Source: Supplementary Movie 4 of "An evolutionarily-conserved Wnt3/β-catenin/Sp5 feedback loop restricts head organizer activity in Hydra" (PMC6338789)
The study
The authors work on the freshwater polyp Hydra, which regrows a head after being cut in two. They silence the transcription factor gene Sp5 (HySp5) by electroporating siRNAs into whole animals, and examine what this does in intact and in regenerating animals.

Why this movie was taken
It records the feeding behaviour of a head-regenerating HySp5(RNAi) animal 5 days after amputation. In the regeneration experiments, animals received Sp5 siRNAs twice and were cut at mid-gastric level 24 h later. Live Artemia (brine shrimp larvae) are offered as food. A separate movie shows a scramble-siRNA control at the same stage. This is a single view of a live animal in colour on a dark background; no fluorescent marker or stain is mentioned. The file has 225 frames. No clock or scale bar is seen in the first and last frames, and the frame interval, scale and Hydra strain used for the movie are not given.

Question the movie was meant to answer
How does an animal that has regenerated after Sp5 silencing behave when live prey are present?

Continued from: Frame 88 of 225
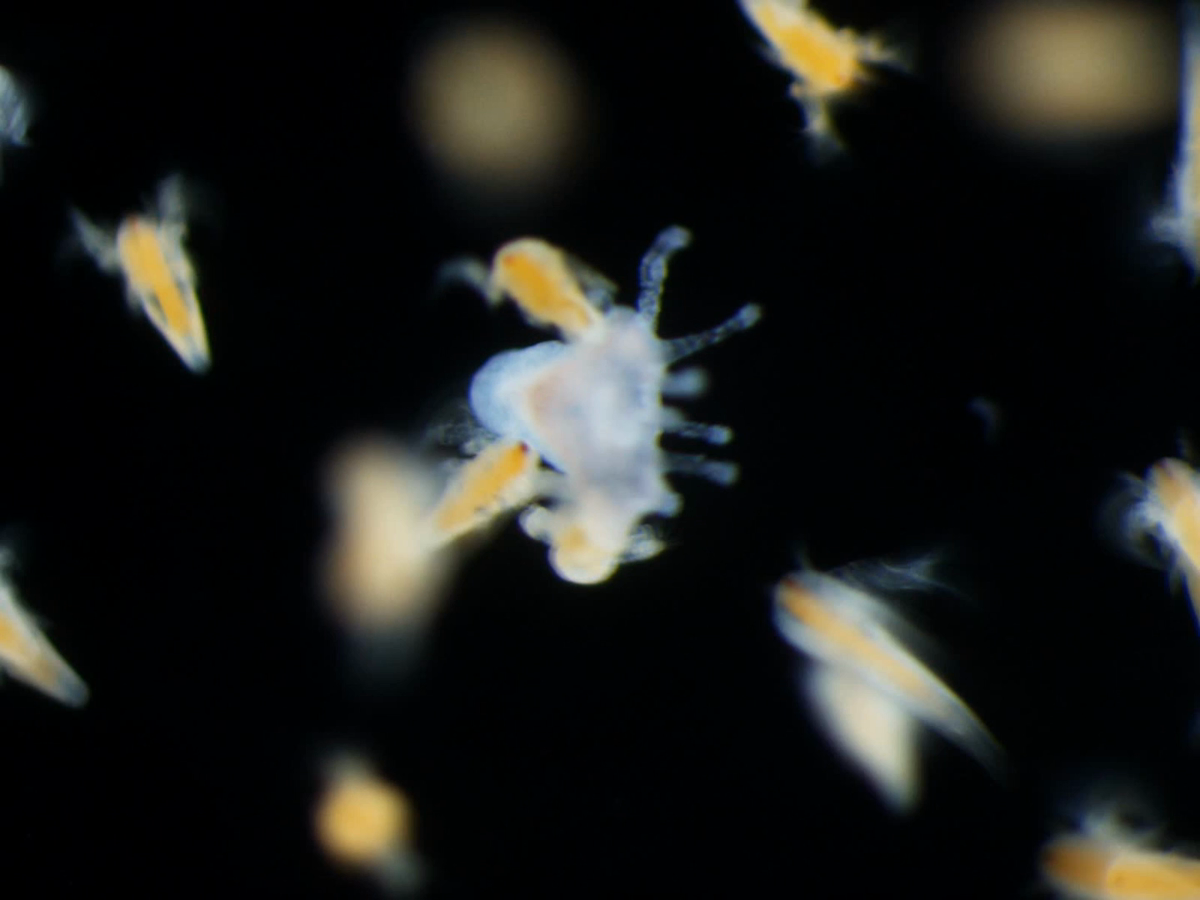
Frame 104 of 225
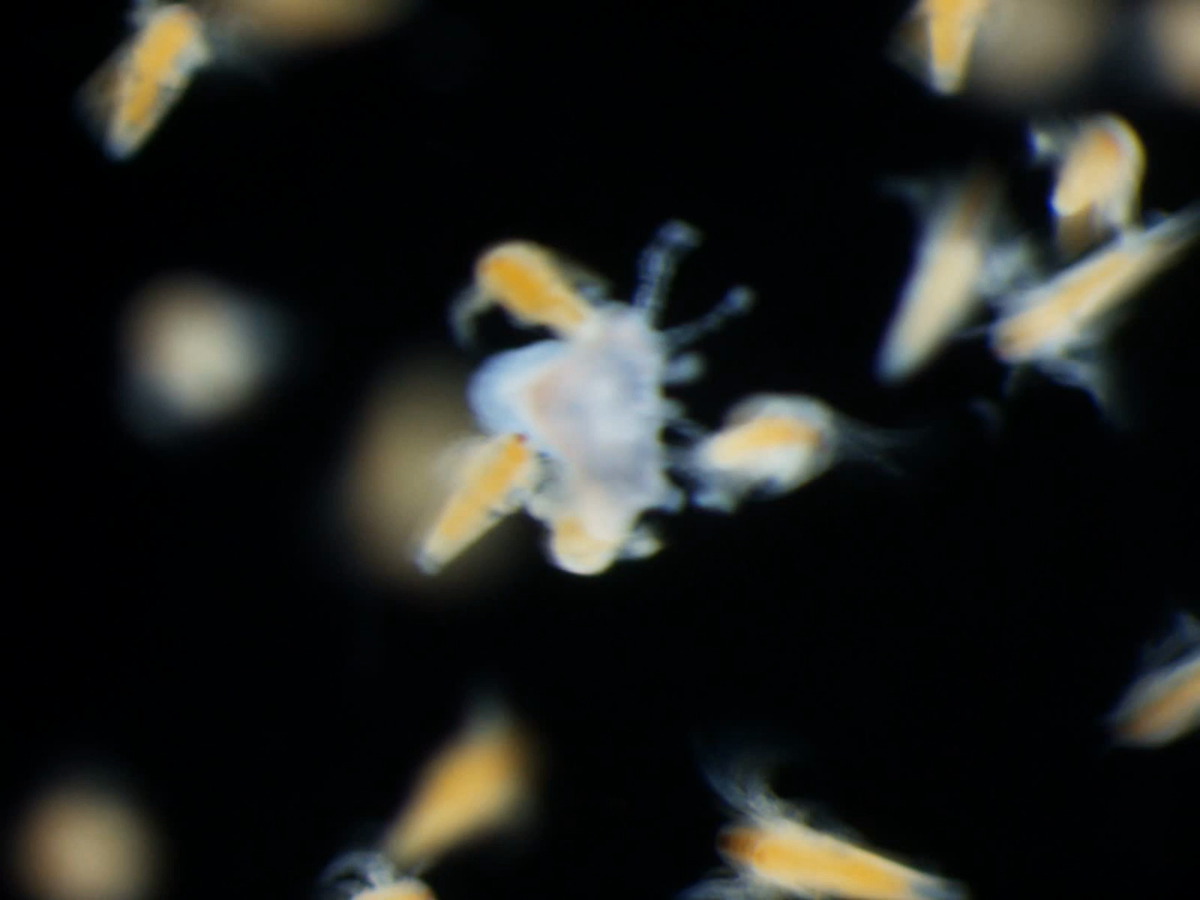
The Hydra now probably holds another nauplius on the tentacles between its two projecting corners, its third catch apart from the flank prey. This prey swims in around frame 93, meets the central tentacles by frame 96 and stays beside them through frame 104, turning and moving its limbs while the swimmer that arrived with it leaves. Two lower central tentacles, outstretched until frame 91, now look short or hidden beside it. Nematocyte capture followed by contraction of the epithelial muscle cells would explain this, but the prey may simply be covering them. The tentacles nearer the short-tentacle corner stay extended, so the response is still local.

The nauplius against the flank keeps its head in the same place from frame 88 to 104, so it too is probably caught. Its head covers the short stubs that stuck out there before feeding, so small tentacles are the likeliest captors, although nematocytes of the body wall could also hold it.

At the long-tentacle corner, the outer end of the prey creeps inward by only about a twentieth of a nauplius length, with its rounded end still exposed; the catch at the opposite corner does not advance. Capture is outpacing ingestion, and no swallowing is visible.

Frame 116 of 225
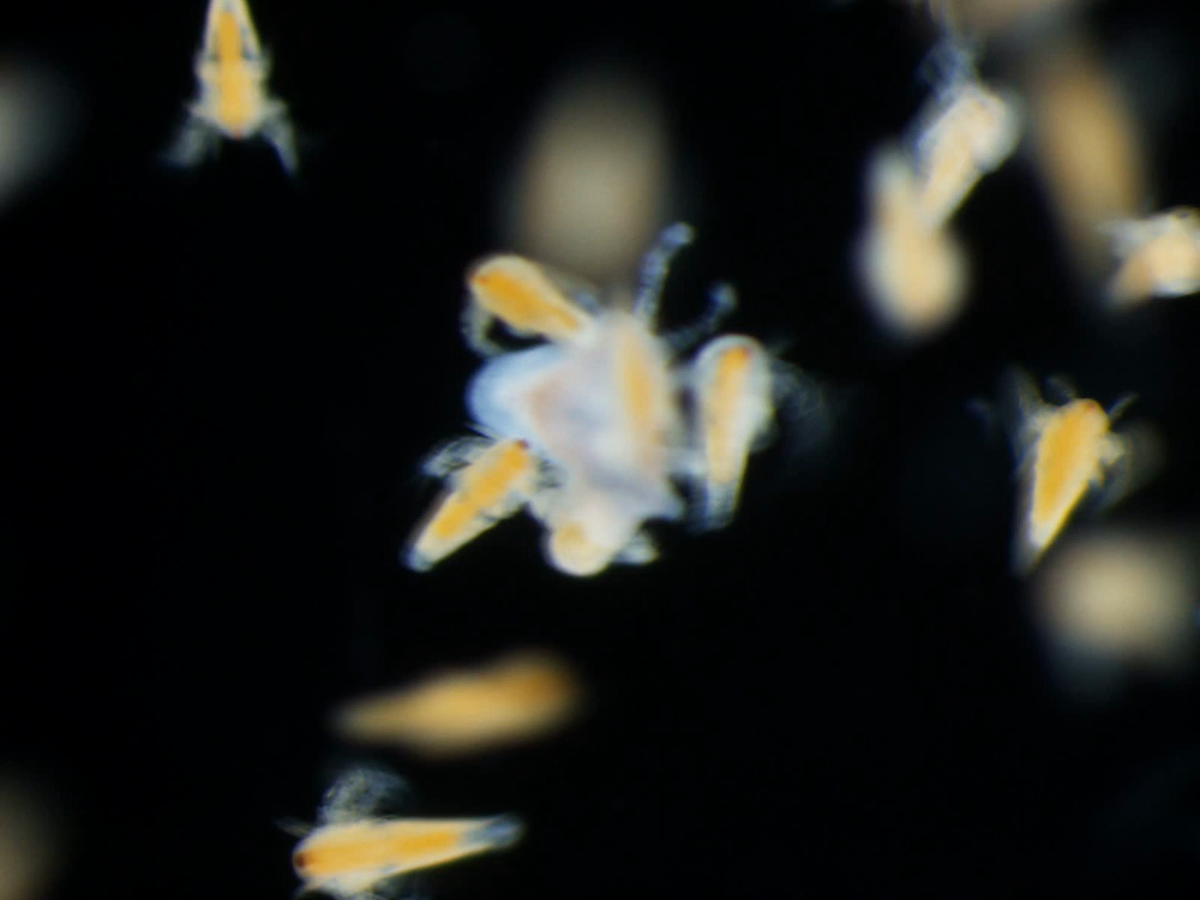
The Hydra does hold the third nauplius, which strengthens last note's "probably". This prey swings its head outward, up along the body, out again and back up by frame 116, while its rear end stays by the lower central tentacles. A free swimmer stroking its antennae this hard should leave; pivoting about one point fits nematocyte threads anchoring the rear. The limbs still beat, so any injected toxin has not paralysed it, and it is no closer to being drawn in.

Another nauplius arrives around frame 110, passes the tethered prey and lies over the middle of the polyp in frames 114–116. It is blurred, so it may simply be swimming above rather than touching the tissue.

The older catches hardly progress: one rounded end remains exposed at the long-tentacle corner, while the prey at the opposite corner and at the flank stay attached, the flank prey still moving its limbs. The tentacles nearest the short-tentacle corner remain extended, so holding prey still hasn't triggered visible whole-polyp feeding or swallowing.

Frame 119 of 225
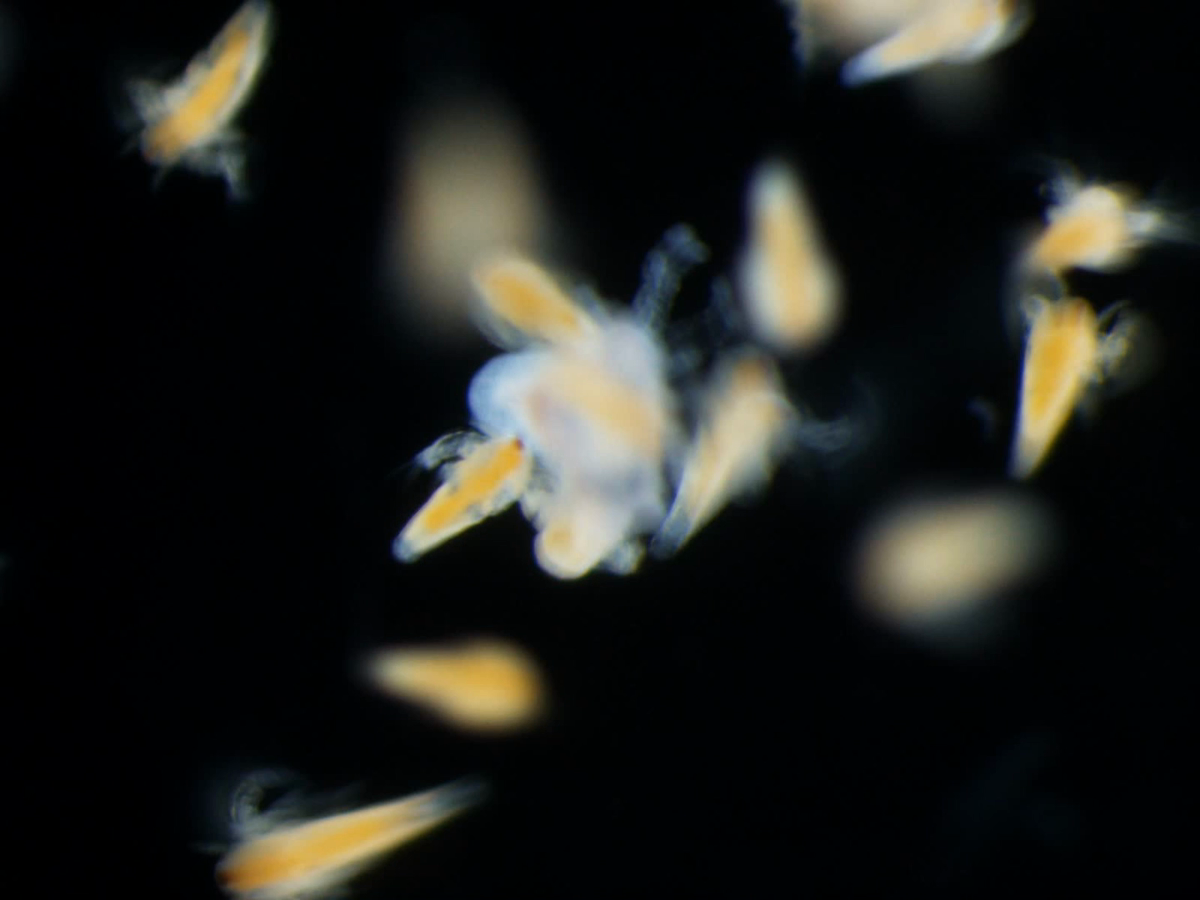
The third catch swings on its hold without clearly being drawn in. From frame 116 to 119 the rear end of this nauplius shifts inward until it lies close to the tissue by the long-tentacle corner, while its head stays out and its limbs keep beating. So the rear is not quite the fixed pivot I described: it is probably tethered to a soft tentacle that can move with it. The rear was almost as close at frame 113 before swinging out again, so the prey's own strokes explain the shift at least as well as shortening of the tentacle by epithelial muscle cells.

The nauplius over the middle of the polyp remains there, turning from lengthwise toward crosswise. Its stay makes a simple pass less likely, but its blur still leaves contact unproven.

The three older catches hold their places, and the outstretched tentacles do not bend even as another swimmer comes close beside them. Feeding remains local, with no visible swallowing.

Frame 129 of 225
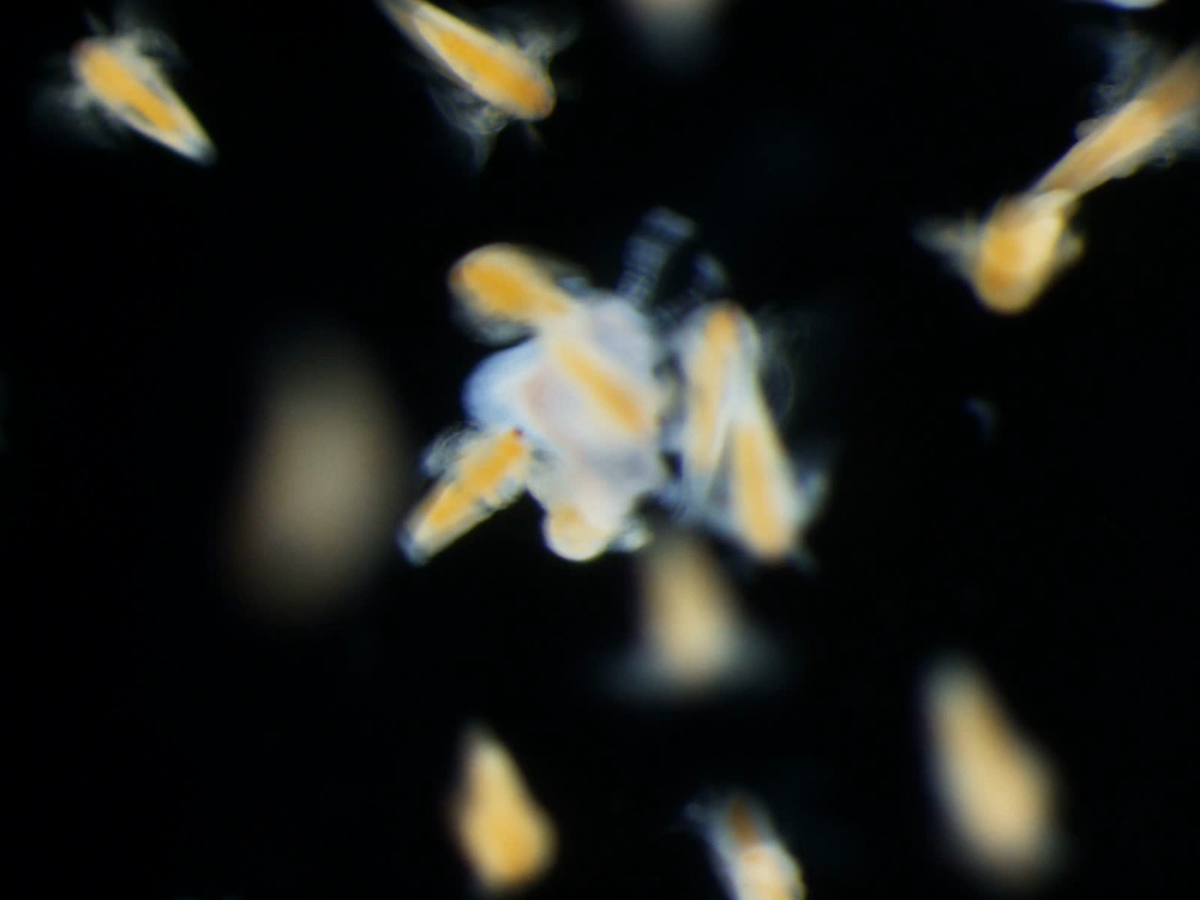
The Hydra probably holds the nauplius over its middle as another catch, adding to its load without visibly swallowing any. This prey was blurred before, leaving contact in doubt. Now it sharpens together with the polyp and keeps nearly the same place and slant through frame 129, which fits nematocyte tethering on the surface. It came in from outside, so its visible gut is not evidence that it has been eaten.

The third catch still swings on its tether: its rear end moves out by frame 122 and partly back by frame 124, and a gap from the body remains at frame 129. The prey's own strokes explain this better than steady tentacle contraction would.

Another nauplius slides along the outer side of the third catch and is not clearly held. The older catches stay put, the flank prey still moving its limbs, and the tentacles near the short-tentacle corner remain extended.

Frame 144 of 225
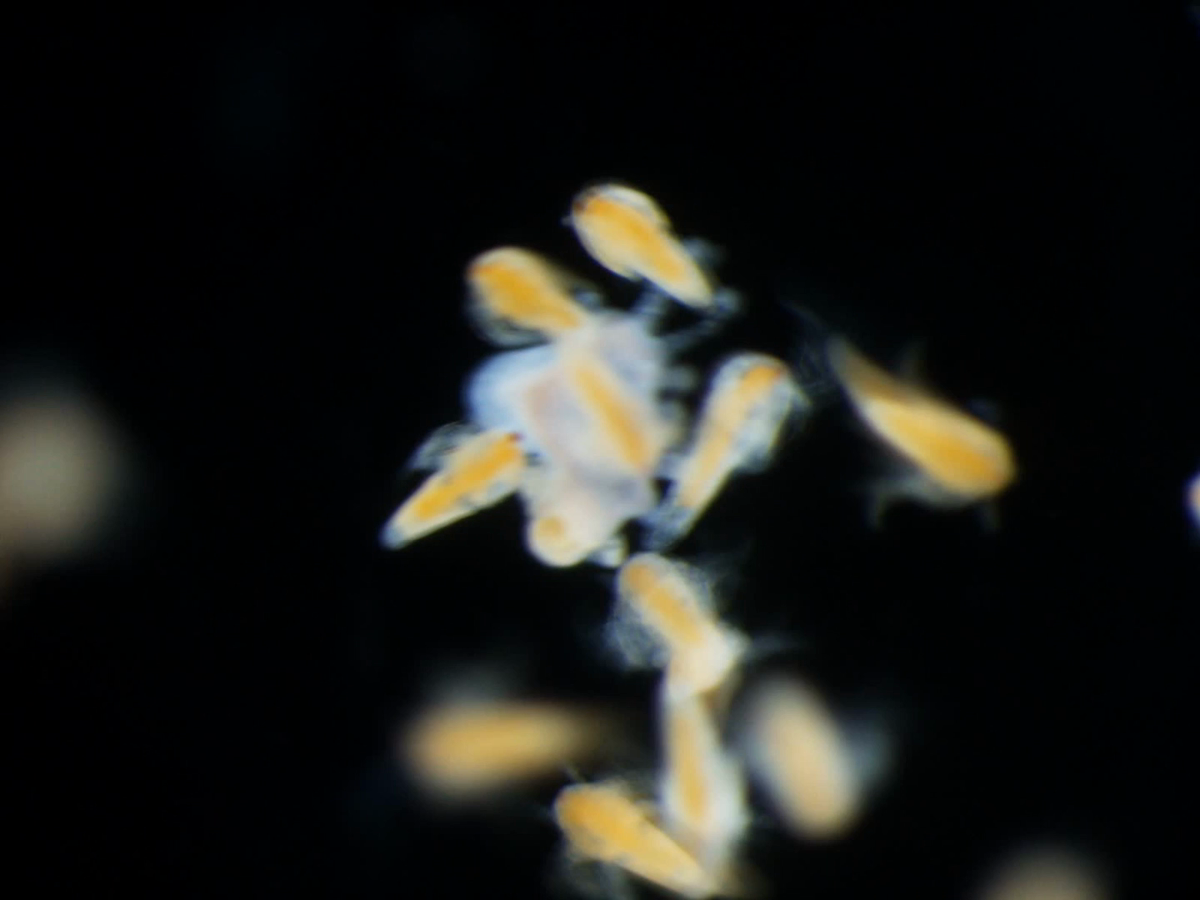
The Hydra now brings its last long, outstretched tentacles, those near the short-tentacle corner, into contact with prey. A nauplius nears their tips by frame 137, lingers while turning, and by frame 142 has its rear end among them. The rear lies across the middle of the thicker tentacle and hides it, and by frame 144 the tip of its neighbour, straight the frame before, hooks against the prey's rear. Discharged nematocytes sticking to the prey and tugging on a soft tentacle would explain this, as would a local bend by the epithelial muscle cells. Neither tentacle has clearly shortened, so contact is clear but an active pull is not.

The third catch swings its head outward while its rear stays by the lower central tentacles, still tethered and beating. The swimmer that slid along it leaves by frame 134, so it wasn't captured. Another now beats head-first beside the long-tentacle corner, without a tentacle seen on it. The nauplius over the body keeps its place, strengthening the case for attachment.

At the long-tentacle corner, slightly less of the rounded end seems exposed. That could be slow ingestion or a small turn of the prey; no mouth rim or completed swallowing is visible.

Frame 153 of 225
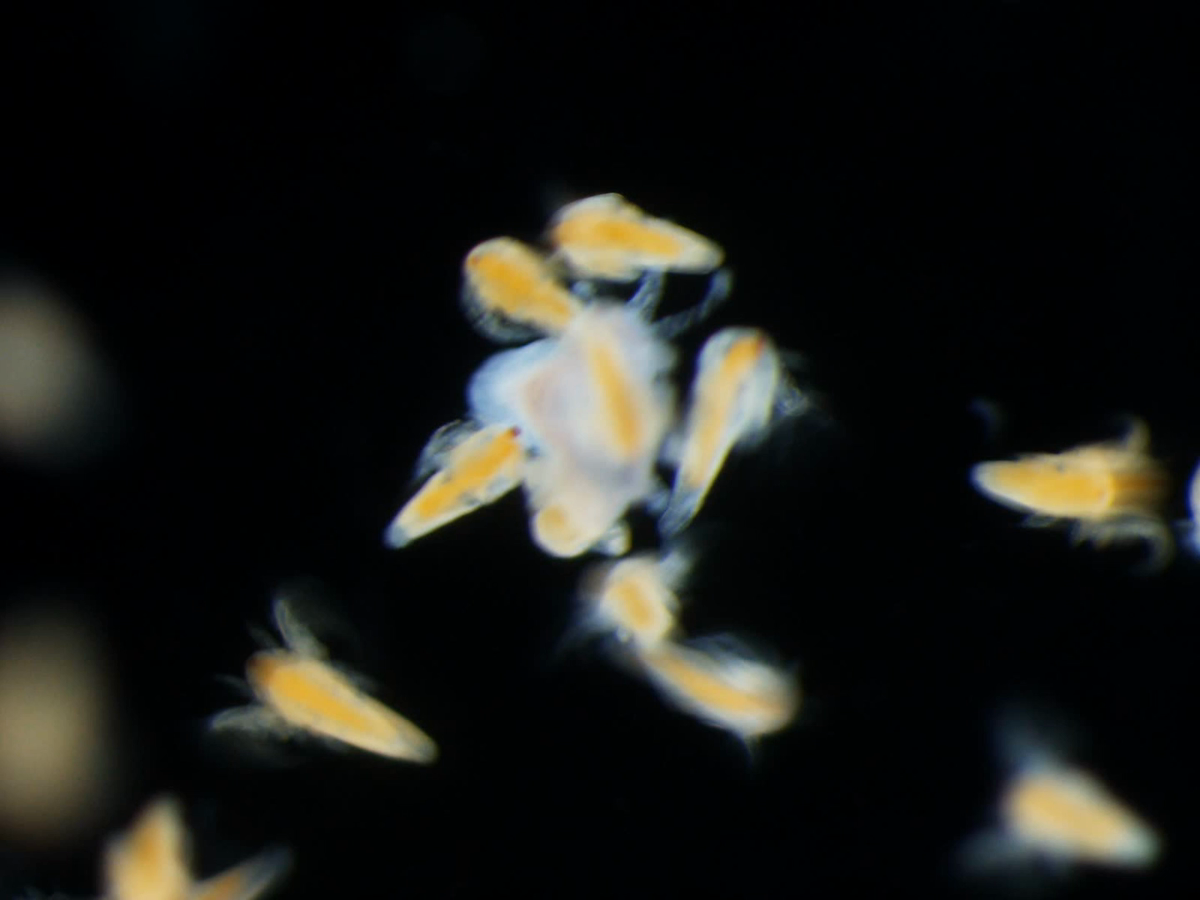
The Hydra probably now holds the prey at its outstretched tentacles near the short-tentacle corner, and those tentacles are stretched rather than shortened. With the nauplius swung crosswise by frame 149, one tentacle runs straight up to it and another arcs out until its tip lies by the prey's rear end. The head swings toward the neighbouring catch while the rear stays by that tip, as expected if discharged nematocytes tether it. The arc could be active bending by the epithelial muscle cells or a soft tentacle dragged by its load. The prey hasn't come closer to the body.

The nauplius beside the long-tentacle corner lingers head-first, limbs beating, with a second trailing it, but no tentacle is seen holding either.

The older catches stay put, and the prey over the body only turns slightly. At the long-tentacle corner, the outer end of the prey has crept a little closer to the polyp's foot-like end, by only a few hundredths of a nauplius length. That is compatible with very slow ingestion or with the corner tissue shortening: the polyp still captures far faster than it could be swallowing.

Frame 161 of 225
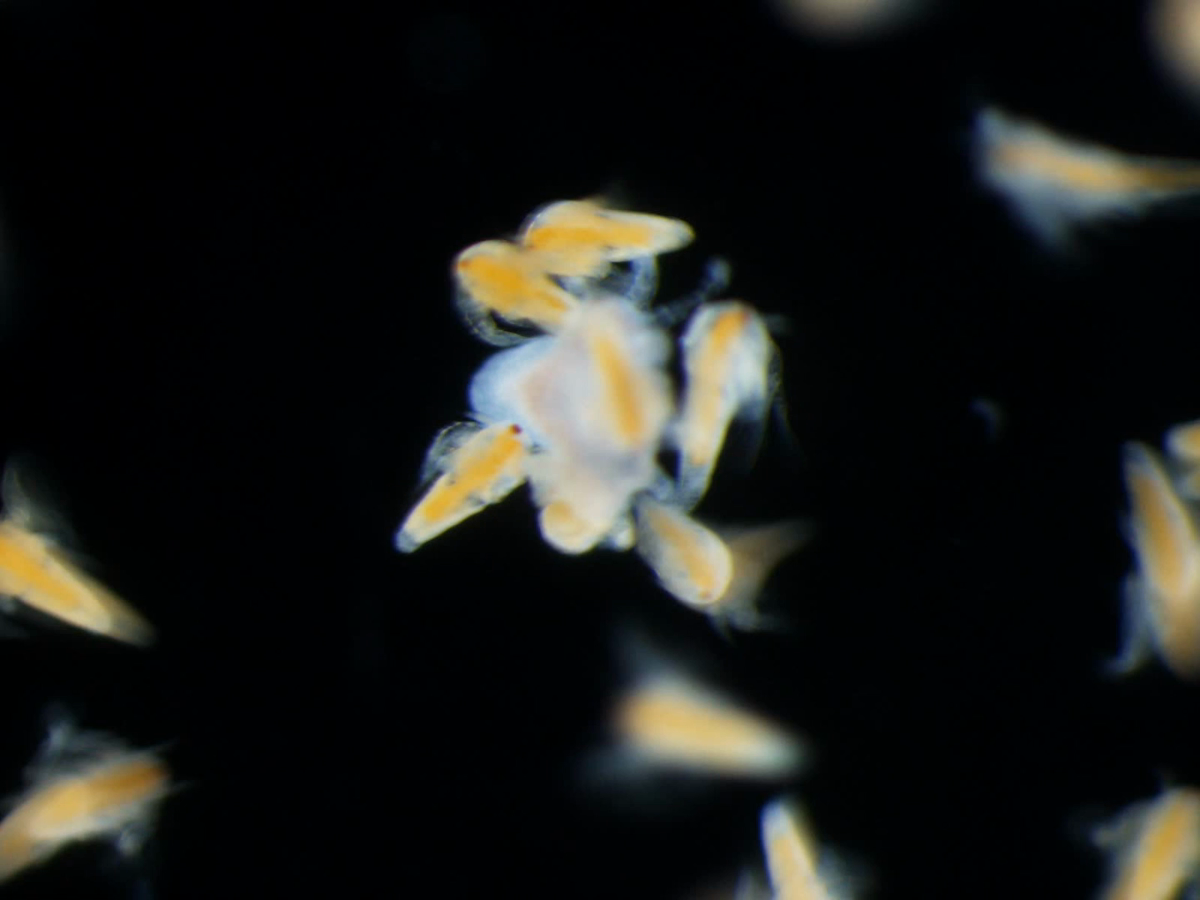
The Hydra keeps its earlier catches, but its hold on the newest one looks different from what I described. The nauplius above the short-tentacle corner jerks back and forth, then swings until its front overlaps the neighbouring catch at frame 161. The arched tentacle stays behind and straightens, its knobbed tip now clear of the prey's rear. So that tip was not a lasting tether; the second tentacle, still reaching under the prey, or entangled limbs probably hold it. The straightening fits a soft tentacle recoiling once its load is gone, rather than active feeding.

At the long-tentacle corner, the lingering nauplius moves off around frame 157, apparently turns, and by frame 161 has its narrow rear against the tissue there. Fresh nematocyte discharge is possible, but one frame of contact cannot show capture. Its follower swims away.

The third catch's rear lies somewhat nearer the body, within its previous swinging range. The rounded end at the corner is still exposed, and no swallowing is visible.

